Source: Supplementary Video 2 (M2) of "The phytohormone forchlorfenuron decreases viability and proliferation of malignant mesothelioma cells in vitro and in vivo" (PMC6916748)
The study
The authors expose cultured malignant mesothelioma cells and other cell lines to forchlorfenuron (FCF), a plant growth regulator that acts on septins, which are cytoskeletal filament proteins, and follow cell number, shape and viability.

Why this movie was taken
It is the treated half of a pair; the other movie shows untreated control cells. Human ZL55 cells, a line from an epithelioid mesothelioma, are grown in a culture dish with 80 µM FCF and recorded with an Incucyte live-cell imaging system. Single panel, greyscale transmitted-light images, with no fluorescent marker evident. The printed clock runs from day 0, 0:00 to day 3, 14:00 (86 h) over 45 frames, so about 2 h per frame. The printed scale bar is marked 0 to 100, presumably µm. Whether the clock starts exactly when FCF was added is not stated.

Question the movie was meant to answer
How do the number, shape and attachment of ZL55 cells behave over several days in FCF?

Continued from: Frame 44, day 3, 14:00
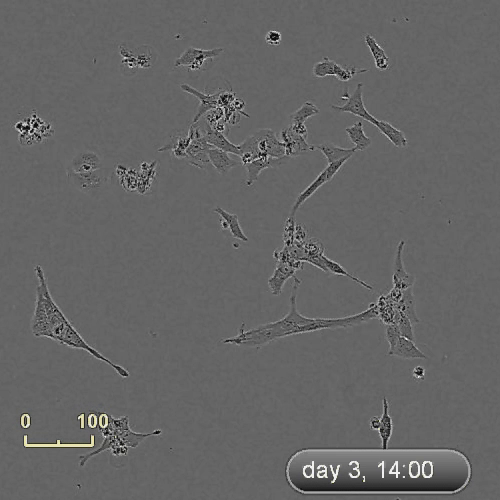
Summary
ZL55 cells balance four processes: adhesion and spreading, crawling, rounding to divide, and loss from the dish. In FCF all four continued. The roughly two dozen sparse, partly rounded cells at day 0, 0:00 became spindles and small groups by 10:00. Divisions with apparently complete furrowing followed (day 0, 12:00–16:00; day 1, 2:00–6:00), with daughters typically re-spreading within 2–4 h. A burst raised the population to about forty by day 1, 18:00–22:00. Many cells crawled with long, slowly released tails; one stayed tethered from about day 0, 20:00 until it let go between day 2, 6:00 and 8:00.

From day 2, probable divisions continued, but net growth stalled. Cells repeatedly contracted, blebbed and often re-spread; others fragmented, for example the waisted cell by day 3, 6:00, or ballooned, as the upper-left sphere did by 8:00. Bright granular texture rose from about 3% to 4–5% of the field at day 2, 20:00 and stayed high, whereas a jump at the same clock time in the untreated dish faded within 4 h. Part of it is resettled debris. At day 3, 14:00 some 30–40 cells remained, many still spread and in contact. Septins were not visible, so their part is inferred.

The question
With its control, the movie answers it for number and shape. Number rose modestly, to about forty by day 1, 20:00, then stalled despite repeated divisions. Cell-covered area went from about 9% to 17% by day 1, 0:00 and 20% at the end; untreated cells went from 11% to 18% and then to nearly 90%, near confluence. The two populations therefore part during day 1. Untreated cells closed into flat, polygonal sheets; treated cells stayed as narrow spindles and loose chains with growing numbers of grainy bodies. Most cells attached and many stayed attached, but individual contacts were unstable and some cells probably died or detached. FCF blocked neither division nor adhesion outright. The authors' caption reads the movie as growth arrest with apoptosis-like shrinking, blebbing and detachment. Other work attributes the growth loss to a G2/M block plus increased apoptosis (PMC8999537); without a death or cell-cycle marker this movie cannot apportion it. Counts and areas come from one field per condition, and the time of FCF addition is unstated.

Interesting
1. Rear release often lags behind crawling. The far-left cell stretched to about 200 µm, whereas the top-left cell lost its tail as it divided (day 1, 10:00–16:00). Some untreated cells also draw out long tails early on, so the lag itself is not proof of a drug effect. Slow adhesion turnover or weak rear contractility could explain it, and FCF can impair epithelial migration even without septins (PMC7016606). Confidence: moderate for the lag, low for a septin cause. Test: image paxillin and myosin with and without FCF, and after septin knockdown.

2. Blebbed, compact cells often recovered, as near the left pair (day 2, 0:00–4:00) and in the lower-left pair (day 3, 12:00–14:00). This suggests reversible cortical contraction or rapid division, so shape alone overestimates death. Confidence: moderate to high that recovery occurs, low on mechanism. Test: caspase and membrane-integrity dyes with a nuclear marker, imaged every few minutes.

3. Probable daughters stayed joined by narrow links that later parted (day 2, 20:00 to day 3, 0:00). Late abscission, or simple tethers, could explain this. Confidence: low, given 2 h sampling. Test: tubulin and midbody markers, comparing bridge lifetimes with the control.

